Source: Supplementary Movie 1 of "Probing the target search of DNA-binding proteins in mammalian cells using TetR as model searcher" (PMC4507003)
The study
The authors use the bacterial Tet repressor (TetR), which has no specific sites in the human genome, as a model to study how a DNA-binding protein moves in a living nucleus. The cells are human osteosarcoma U2OS 2-6-3 cells, carrying at one genomic locus about 200 inserts, each with 256 lacO and 96 tetO (TetR-binding) repeats.

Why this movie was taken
To test purified TetR labelled with the red dye Atto647N after microinjection into the nucleus of living cells (1 µM in the needle). Part A is labelled as a phase image of a U2OS 2-6-3 cell, part B as a fluorescence image of U2OS 2-6-3 cells; they appear at different times. The fluorescence in B is probably TetR-Atto647N, but the label does not say; related figures also use NLS-LacI-YFP to mark the array. White outlines and arrowheads are added graphics, not explained in the caption. Timing and scale bar length are not given.

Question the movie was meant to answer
Where does the labelled protein go after injection, and does it behave like functional TetR?

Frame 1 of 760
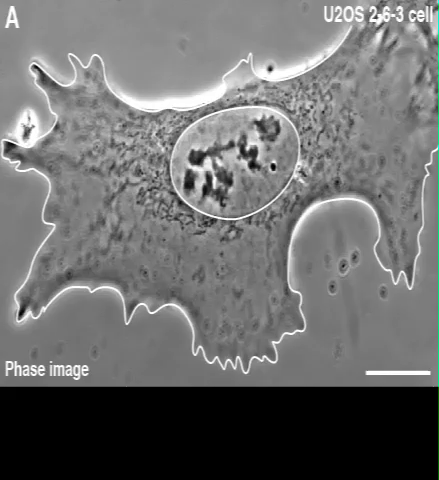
This human osteosarcoma cell is the living test chamber for a bacterial protein. TetR normally represses tetracycline-resistance genes by binding tetO as a dimer, and because the human genome has no specific tetO sites, the only high-affinity targets here are the repeats in the engineered array. Elsewhere in the nucleus, TetR should diffuse and bind DNA only weakly and briefly. Injecting purified, dye-labelled TetR therefore asks whether it survives labelling and delivery well enough to find that array, and whether it stays in the nucleus.

At this point the cell is an adherent, interphase cell that looks healthy: it is spread thin, with concave edges strung between spiky attachment points, as expected for a cell pulling on its adhesions. Its oval nucleus is intact, and the dark, irregular bodies inside, dense in phase contrast, are most likely nucleoli. A small, round, dense body lies apart from them; phase contrast cannot say whether it is a small nucleolus, another nuclear body or even the array. Short threads and granules crowd around the nucleus, probably mitochondria and vesicles, while the outer cytoplasm is sparser. No needle is visible, and phase contrast does not report TetR, so this frame shows the anatomy but not where the protein is.

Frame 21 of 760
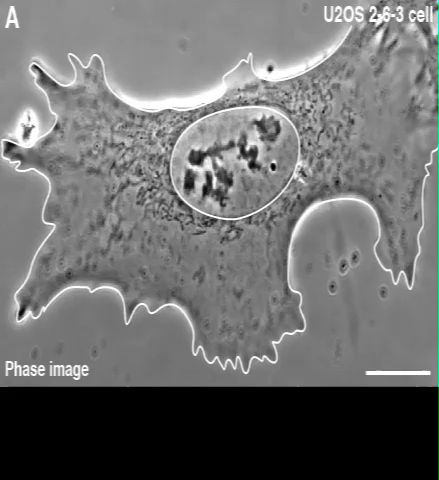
The cell is holding steady, with no visible response to injection: its nucleus keeps its shape and place, the nucleoli keep their arrangement, and the edge and its spiky attachments do not move. A needle entering the nucleus would be expected to dent it or shift its contents, and a damaging one to make it swell or the cell retract. None of this is seen, so the nucleus was probably not being injected in this interval, though the movie does not say whether it had been injected earlier.

The organelles briefly look sharper and the nucleoli paler, then both revert together, which points to a focus change rather than remodelling. At that other focus, wavy threads run farther from the nucleus, so the outer cytoplasm is less sparse than I first said. Their long, separate shape fits a healthy mitochondrial network, still a guess without a marker. The small dense nuclear body stays put, which does not settle its identity.

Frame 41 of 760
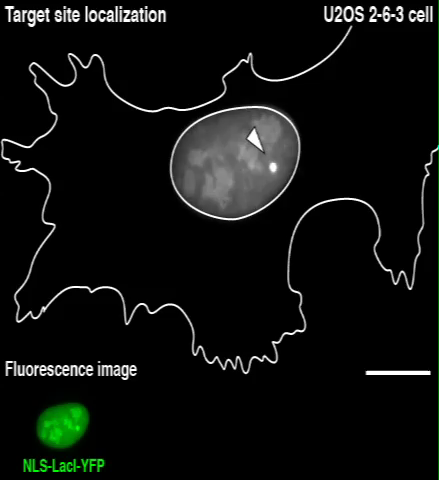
The cell's engineered array is now marked by its own reporter: a bright focus sits exactly where phase contrast showed the small dense body. The fluorescence is probably NLS-LacI-YFP, as the inset names it and its nucleus has the same shape and pattern. LacI binds lacO, and about 200 inserts of 256 repeats offer some 50,000 sites in one place, enough to concentrate it above the diffusing pool. The earlier open question is thus largely settled: the dense body is most likely the array, in keeping with other work in this line, where the silent locus is highly condensed and carries heterochromatin marks (PMC2858074).

The cytoplasm is dark, as expected if the NLS keeps importing LacI. The nucleoli are moderately brighter than the nucleoplasm. The basic NLS might stick to their RNA, but another cell in the same study carries this reporter with no clear nucleolar enrichment, so the NLS alone may not explain it. Only the view has changed, so this shows established binding, not its arrival. TetR's target, tetO, lies in this same locus, but nothing here yet reports TetR.

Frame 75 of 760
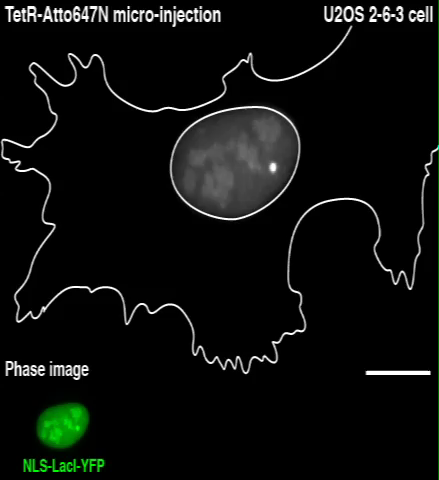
LacI stays bound at the array throughout: its focus keeps the same place in the nucleus, so the locus is not wandering measurably and remains a stable landmark for where TetR should go. The freely diffusing pool in the nucleoplasm and the nucleolar signal both dim gradually, while the cytoplasm stays dark, giving no sign that LacI is leaking out. Photobleaching probably explains the dimming; the array may be bleaching too, but its signal looks saturated, so its apparent constancy does not prove that LacI is retained more tightly.

Partway through, the nucleoli change outline and a faint bridge appears between some of them, while the nuclear border and array hold still. This is more likely a focus shift than nucleolar remodelling.

The heading now announces TetR injection, but the pattern is still that of LacI, with no new signal and no needle, so TetR delivery is not yet shown.

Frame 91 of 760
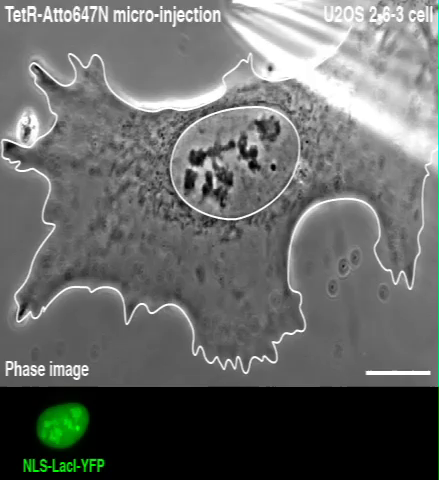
The cell has not yet been injected, but delivery is now close: a broad bright glare, probably the out-of-focus injection needle, abruptly covers the cell arm beside the nucleus. It seems to lie above the cell, because the nuclear border is not dented, the nucleoli and array keep their places, and the edge does not retract. The cell therefore enters the test without visible damage, giving a clean baseline for any later response.

Aiming at the nucleus makes sense for this protein. A TetR dimer is roughly 46 kDa, near the size at which nuclear pores slow passive entry, so nuclear injection would put it beside its target without relying on import.

Back in phase contrast, a dense strand joins some nucleoli where LacI showed a faint bridge, so that bridge was probably real nucleolar material coming into focus. The array is again a compact dense body, but TetR remains unreported.

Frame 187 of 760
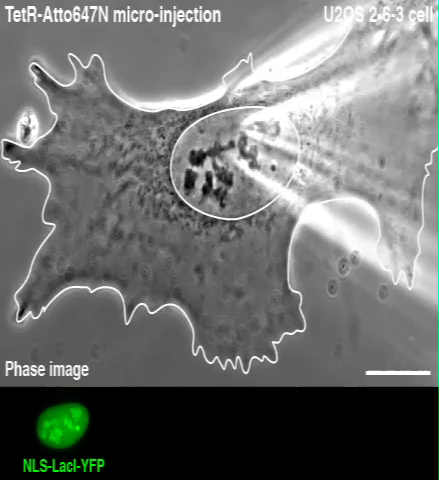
The nucleus has now become the needle's target, but it shows no sign of having been pierced. After holding still beside the nucleus, the bright glare sweeps across the nuclear border in the later part of the interval and narrows to an apex over the nucleoli. Moving as one tapered body, it supports the earlier reading that this is the needle. The nuclear border does not dent, the nucleoli and array stay in place and remain visible through the glare, and the cell edge does not retract. The needle is therefore probably still above the cell, though glare could hide a small puncture.

The apex sits to one side of the array, which should not matter: a protein of TetR's size, released in the nucleoplasm, would be expected to diffuse through the nucleus within seconds to tens of seconds, so the array could be found by search rather than by direct delivery. The LacI inset is unchanged and looks like a reference still, so neither TetR's release nor its binding is reported yet.

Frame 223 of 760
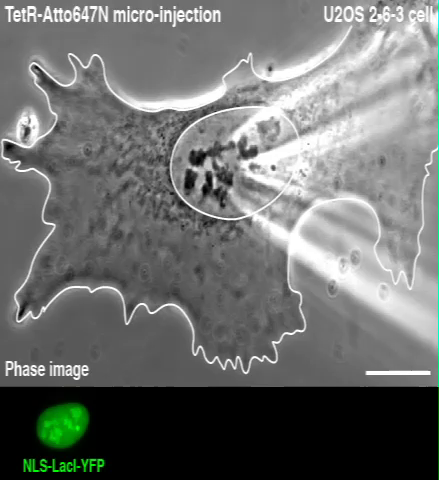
The nucleus stays undisturbed while the needle is moved into a new position above it. Early in the interval, the needle's apex slides across the nucleus until it lies between the nucleoli and the array, then it holds almost still. The array does not shift, and the nearest nucleolus seems to change shape only where glare crosses it, as expected if the needle is still above the nucleus. Pressing on the nucleus would probably displace or defocus these bodies together.

One correction: I cited an undented nuclear border and a steady cell edge at the last step, but both are traced by drawn outlines that could hide small deformations, so the nucleoli and array are the better evidence.

The pause probably precedes lowering of the tip. A shallow puncture or slow release cannot be excluded, because phase contrast would not reveal a small dose of TetR, and the LacI inset is unchanged.

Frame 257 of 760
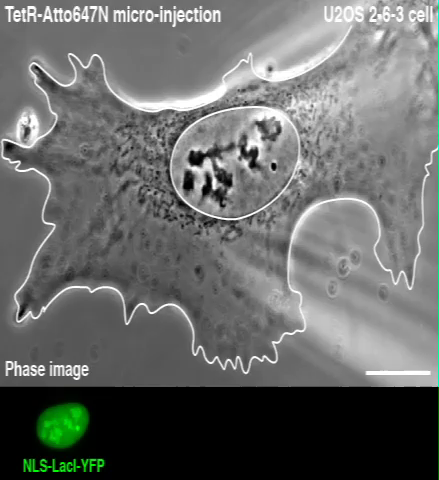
The nucleus is most likely injected early in this interval. Just after the pause, the needle's glare lifts off for a moment, showing the nucleoli and array still where they were; then the needle drops back and the nuclear contents jump. The array is pushed aside by slightly more than its own diameter, about 6% of the nucleus's length, while nucleoli on the opposite side of the tip shift slightly the other way and a phase-bright patch spreads between them. Contents moving apart from the tip, with the surrounding cytoplasm unmoved, are what a puff of fluid inside the nucleus should cause; pressure from the tip may contribute. An optical shadow or a stage movement would not push the two sides apart.

The nucleus then recoils. The array is about halfway back within some 12 frames and almost home as the needle rises away and its glare fades, as expected of an elastic chromatin network that lets injected fluid spread or leave. Recovery is incomplete: the nucleolus nearest the tip keeps a new, bent shape and others are slightly rearranged.

The wound itself cannot be seen, and phase contrast does not report TetR. The LacI inset is unchanged, so only the dye signal can show whether protein came with the fluid.

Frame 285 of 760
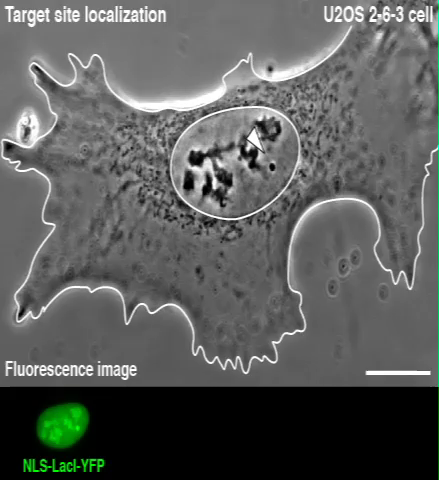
The nucleus settles after the injection with its anatomy intact. Once the last glare clears, early in the interval, the array and nucleoli creep a little further toward rest, by roughly a quarter of the array's diameter, while the surrounding cytoplasm barely moves. This slow tail fits chromatin still relaxing after being pushed apart. The nucleolus nearest the needle keeps the altered shape it took at injection, so the mechanical effect is partly lasting. The perinuclear organelles remain spread out rather than rounding up or clumping, which argues against a large, unsealed wound.

The array stays compact, which does not count against TetR binding. In other work, this locus opens to about six times its area when a strong transcriptional activator is tethered to it (PMC2858074), whereas TetR alone carries no activation domain. A new arrowhead seems to point toward the array, where roughly 19,000 tetO repeats would be expected to compete well against weak DNA binding elsewhere. A small injected dose might contain only thousands to tens of thousands of molecules, so the array could hold a large share.

The label now says fluorescence, but the picture is still phase contrast, so TetR's arrival remains unshown.

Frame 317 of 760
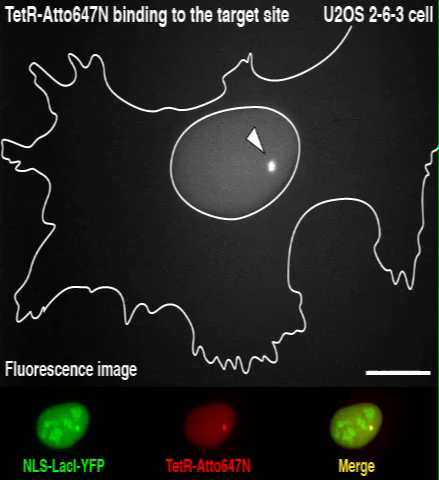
TetR has reached the nucleus and is concentrated at its target: its dye signal forms a bright focus at the LacI-marked array, over a weaker pool spread through the nucleoplasm. Bound tetO repeats probably hold TetR there, while the diffuse pool searches, diffusing and binding other DNA briefly. This supports delivery at the needle's puncture-like visit, though TetR's arrival and the search itself are not shown.

LacI is displayed first, with its focus and brighter nucleoli. Its focus has shifted very slightly since before injection, by about the same distance and direction as the dense body, which strengthens their identity as one locus. TetR shares the focus but not the nucleolar enrichment. Leakage of YFP signal should have carried both features, so it is an unlikely explanation. The difference may reflect something LacI's NLS binds in nucleoli, but that is a guess. TetR shows no clear nucleolar holes either, although out-of-focus light could fill them.

The cytoplasm is no brighter than the surroundings, so TetR is largely retained in the nucleus. Labelled TetR therefore appears functional, but releasing it with a tetracycline would test specificity more directly.

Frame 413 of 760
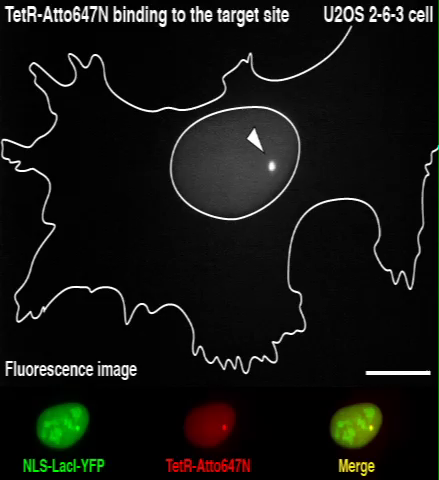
TetR stays concentrated at the array, and its diffuse nuclear pool is steadier than it looks. The whole nucleus dims by about a third, but the haze around it dims almost as much; set against that haze, the pool loses only about a tenth. The apparent fading is therefore mostly falling background, perhaps out-of-focus or stray dye bleaching or clearing, with little room for loss of nuclear TetR. Slight photobleaching of Atto647N could explain the remainder. This assumes that displayed brightness follows dye amount.

The focus keeps its place and compact shape. Its bright centre shrinks a little as the underlying background falls, but it is saturated, so neither further binding nor slow release can be measured. A steady focus above a nearly steady pool fits a population holding tetO persistently, even if single molecules come and go; exchange between the two would leave no trace in these frames.

The cytoplasm stays as dark as the cell-free surroundings. With less haze to hide it, a rising cytoplasmic signal should now be easier to see, which strengthens the case for nuclear retention, although protein diluted through the cytoplasm could be missed.

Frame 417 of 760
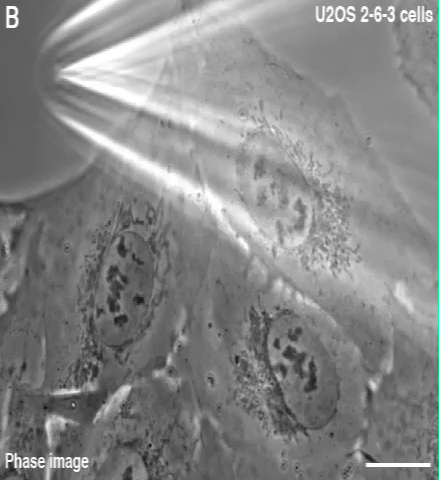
The system under view is now a new group of cells, so nothing here is a response of the first one. Just before the switch, with the drawn outlines gone, TetR in the first cell still filled the nucleus to its own border and stayed focused at the array, which supports nuclear retention without relying on the tracing.

The new cells are adherent and in interphase. Three clear nuclei have intact borders and several irregular nucleoli, and short threads, probably mitochondria, cluster mostly to one side of each nucleus. The needle already lies over one cell, its glare making that cell's nucleoli look paler, but its apex is beyond the nucleus, so nuclear injection is not shown.

Neighbours give this part an internal control: TetR should light up only injected nuclei, whereas dye or autofluorescence artefacts could appear in all of them. No array can be picked out confidently here, because small nucleoli look similar in phase contrast.

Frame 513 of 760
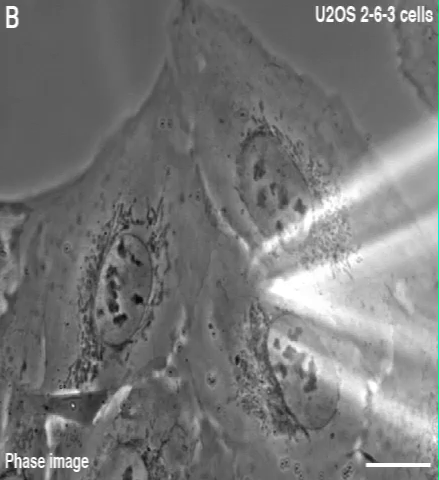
The first of the three nuclei is almost certainly injected here. The needle's tip sweeps across the cell sheet and pauses over this nucleus; then, as the tip jerks toward the nuclear border and back, the interior abruptly fills with a phase-bright patch that surrounds and hides several nucleoli while the nuclear rim turns dark. The flash is gone within a few frames, but the nucleoli stay partly rearranged, the nucleoplasm beside them remains paler and a bright edge persists along one side. A sudden inflow of dilute fluid, spreading or draining quickly, would produce just this sequence, since phase contrast reports density. A tilt or focus jump is less likely, because the threads and border around the nucleus stay sharp.

The nucleus keeps its oval outline and the perinuclear threads stay in place, so there is no lasting swelling, collapse or large wound. The disturbance remains after the needle has left, so it is not needle glare. Whether TetR entered with the fluid is not reported.

The needle then crosses quickly to the other two nuclei and ends between them, just short of the nearer one's border. Those nuclei show no comparable flash and only change contrast under the glare, so at this point the first nucleus is the only one with an injection-like response.

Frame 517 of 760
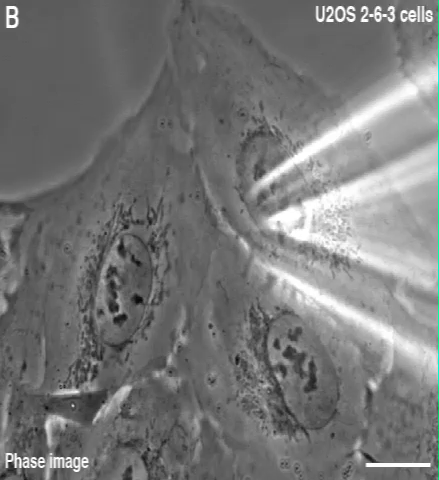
The needle passes the nearer of the two unvisited nuclei and turns to the other one, so a second nucleus may now be about to receive TetR. Within these few frames the apex moves steadily away and comes to lie at or over the near end of that second nucleus. Glare hides most of its nucleoli, and the part of its border still visible is not dented, so contact or puncture is not shown; nothing resembles the bright flash seen in the first nucleus.

The bypassed nucleus regains dark nucleoli in the same arrangement as the glare clears, so its earlier paleness was needle light, not a nuclear response. If it is not visited later, it can serve as the uninjected control.

The first nucleus keeps its rearranged nucleoli and paler nucleoplasm although the needle is now farther away. The change is therefore a lasting mark of the injection-like flash rather than needle light, while phase contrast still cannot report TetR.

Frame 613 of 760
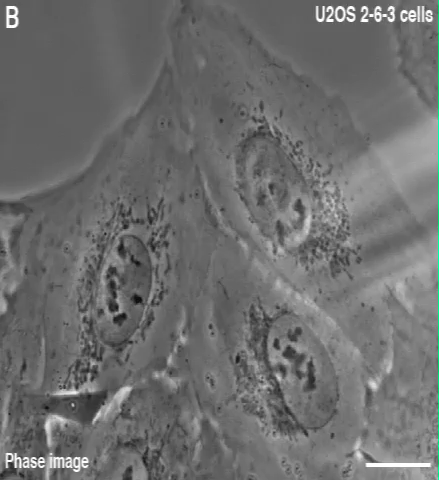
The second and third nuclei are now each jabbed by the needle, and they respond very differently. Over the second nucleus the apex holds for some time, pulls back for a moment, showing sharp, dark nucleoli, then returns as the light over the nucleus scatters and smears. When the needle leaves, the nucleoli nearest the jab have become pale and broken up, and this persists. Injected fluid probably diluted or deformed that region. The phase-bright crescent and two dark nucleoli at the far end were already there before the needle came, so they are not injection effects. The border stays oval, so there is no overt rupture.

The needle then moves to the bypassed nucleus and pauses; for an instant its cone becomes sharper and reaches deeper over the nucleoli, as expected if the tip is lowered, before it returns and rises away. This nucleus regains dark nucleoli almost in their earlier arrangement, with only slight reshaping, so it was probably injected gently. It can no longer serve as an uninjected control.

All three nuclei have now been visited with a brief jab or flash. The responses rank from strong in the first two to weak in the third, perhaps reflecting dose, but only the dye can show which received TetR.

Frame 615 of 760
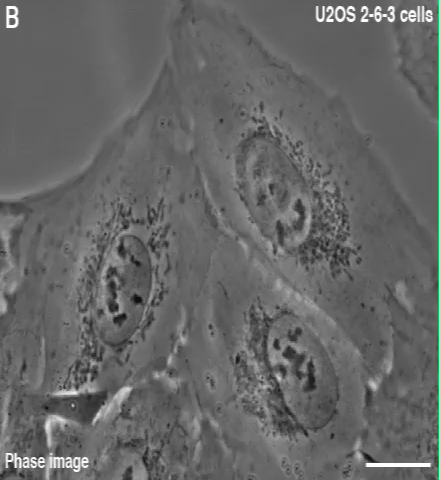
The three cells now stand free of the needle: its last glare disappears within these two frames, while nuclei, organelles and cell edges hold their positions. With even light across the group, the second nucleus still has pale, broken-up nucleoli at the end nearest the jab, so its altered state does not depend on the needle's shadow. The bright crescent at its other end predates the needle's visit and dims only slightly as the glare goes. It is probably a feature of this nucleus, such as a thick or tilted edge, rather than injected fluid.

The organelles beside this nucleus look like granules and small rings rather than the threads seen around the first nucleus. In other cells, calcium entering through a wound can fragment mitochondria, but these organelles were already granular before the needle reached the cell, so this is more likely that cell's ordinary state.

The first nucleus keeps its paler, rearranged interior, while the third looks almost as it did before. Which nuclei hold TetR remains unreported.

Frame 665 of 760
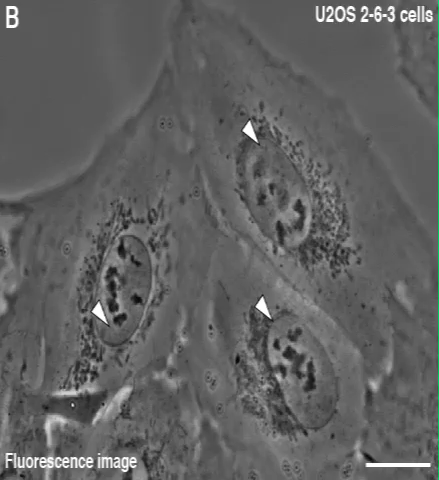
The three cells tolerate the needle's visits without visible deterioration: their nuclear borders stay oval, their nucleoli keep their places and the surrounding organelles do not collapse or scatter. The nucleoli paled by injection in the second nucleus and the rearranged ones in the first show no clear recovery, so the disturbance outlasts the needle, though without worsening.

One new arrowhead points at or near the border of each nucleus, probably marking where the array should light up, as in the first cell. All descendants of this clonal line inherit the same integrated locus, so one TetR focus per nucleus would be expected if each received enough functional protein. In other work, silent chromatin often lies near the nuclear envelope, which would fit these marked sites, but no convincing dense body appears there. An array may be too small or out of focus to see.

The label says fluorescence, but the cells are still in phase contrast, so TetR's delivery and binding here remain unshown.

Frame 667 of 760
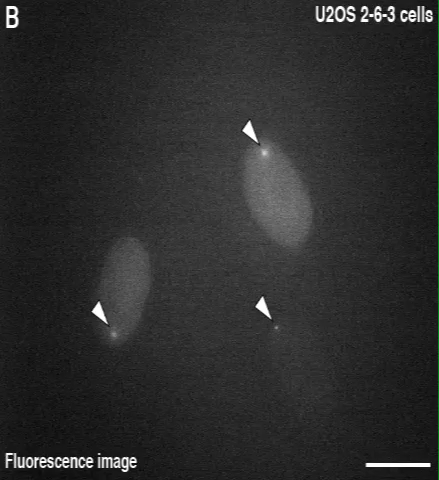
TetR has probably reached all three nuclei, each showing a single focus at its marked site just inside the nuclear border. This matches the one inherited array per cell predicted earlier, though no LacI reference confirms the loci here. The signal lacks LacI's nucleolar enrichment and resembles the first cell's TetR pattern, so it is most likely the dye.

The nuclei clearly hold different amounts, and the order fits the injury each showed. The two whose interiors were lastingly disturbed have strong pools of similar size; the third, which barely changed under the needle, has roughly a tenth as much above its surroundings. A harder jab thus probably delivered more protein. Yet the third nucleus keeps a distinct focus, about half as bright overall as those of its neighbours. A focus that shrinks far less than the free pool is what high-affinity tetO capture predicts: the array takes a large share of a small dose. Its sites are probably mostly unfilled there, while occupancy in the other two cannot be judged. Focal depth could also alter these brightnesses.

The cytoplasm stays near background, so even the disturbed nuclei have largely retained their protein. Only the view changed, so TetR's arrival itself is not seen.

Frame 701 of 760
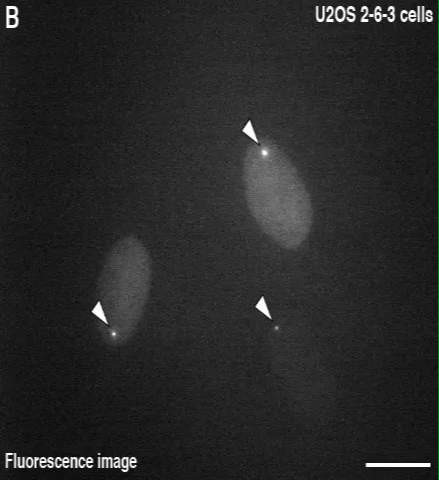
TetR stays bound at one array in each nucleus, and the changes in the foci are most likely focus adjustments rather than new capture or release. All three foci first blur and nearly fade together, as the nuclear edges soften too, then return together. A moment later the foci of the two TetR-rich nuclei become sharp and about 1.5 to 2.5 times brighter at their peak in one step. The third focus looks fuzzy for an instant, then settles a little sharper than at the start. Binding or release would not be expected to jump in step in separate cells, nor to leave the diffuse pools unchanged, as they are here. The arrays probably lie at somewhat different heights, but this interval gives only a hint that the third is apart from the other two.

This makes focal depth more important than I allowed when reading site occupancy from focus brightness. After refocusing, the two rich nuclei have clearly stronger foci than the third, so the ranking still follows the nuclear pools, but partial filling remains unmeasured.

The foci keep their places and the diffuse TetR stays nuclear. The pools dim only slightly along with the background, giving no clear sign of leakage.

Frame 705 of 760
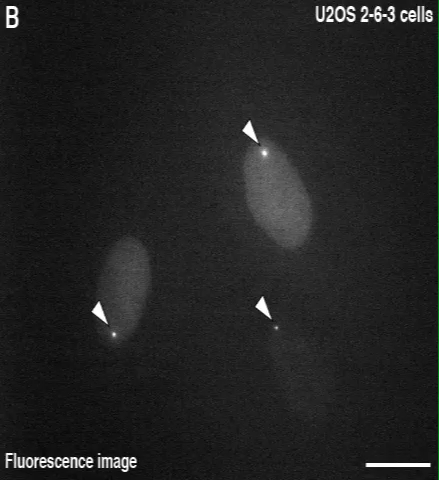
TetR remains bound at the same single site in all three nuclei, across a brief blackout that is not a biological event. Both the foci and the diffuse pools vanish, along with the background, and then return together. Unbinding would have spread the dye through the nucleus rather than erased it, so the excitation light was probably interrupted. The loss of all signal also confirms that the foci and nuclear pools depend on illumination.

If the blackout marks a pause in recording, its length is unknown. Even so, the foci return at nearly the same places inside the nuclear border and with similar sharpness, so TetR was still concentrated at the arrays afterward. That fits stable occupancy of tetO by the population, although individual molecules could have exchanged unseen.

The haze around the cells returns dimmer, and the nuclear pools dim with it but still stand out clearly. Their order of brightness is unchanged, and the cytoplasm shows no gain, so there is no sign that TetR leaked out.

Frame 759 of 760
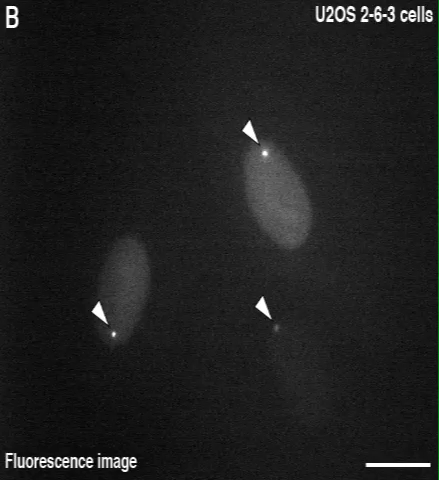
TetR stays held at the single array in each nucleus until the movie ends, and only focal depth appears to change. The two TetR-rich nuclei's foci dip briefly and recover. Then the third nucleus's focus blurs until it almost vanishes, while the rich nuclei's foci swell and one of them also loses its sharp peak. The third focus returns at the same place and partly sharpens and softens again. At the end its peak is lower than at the start, but its total light is about the same, so it is spread out rather than lost. Its faint surrounding pool does not brighten, as it might if the array had shed its TetR. One focus fading as others grow supports the hint that this array lies at a different height.

The diffuse pools keep their order of brightness and barely dim, and the cytoplasm stays dark, so the needle wounds have not visibly let TetR drain out.

Together, the two parts suggest that labelled TetR behaves as functional protein: it remains nuclear, spreads through the nucleoplasm and concentrates at one locus, matched to LacI in the first cell. The search itself, single-molecule exchange and release by tetracycline are not shown, so binding kinetics and drug response remain untested here.

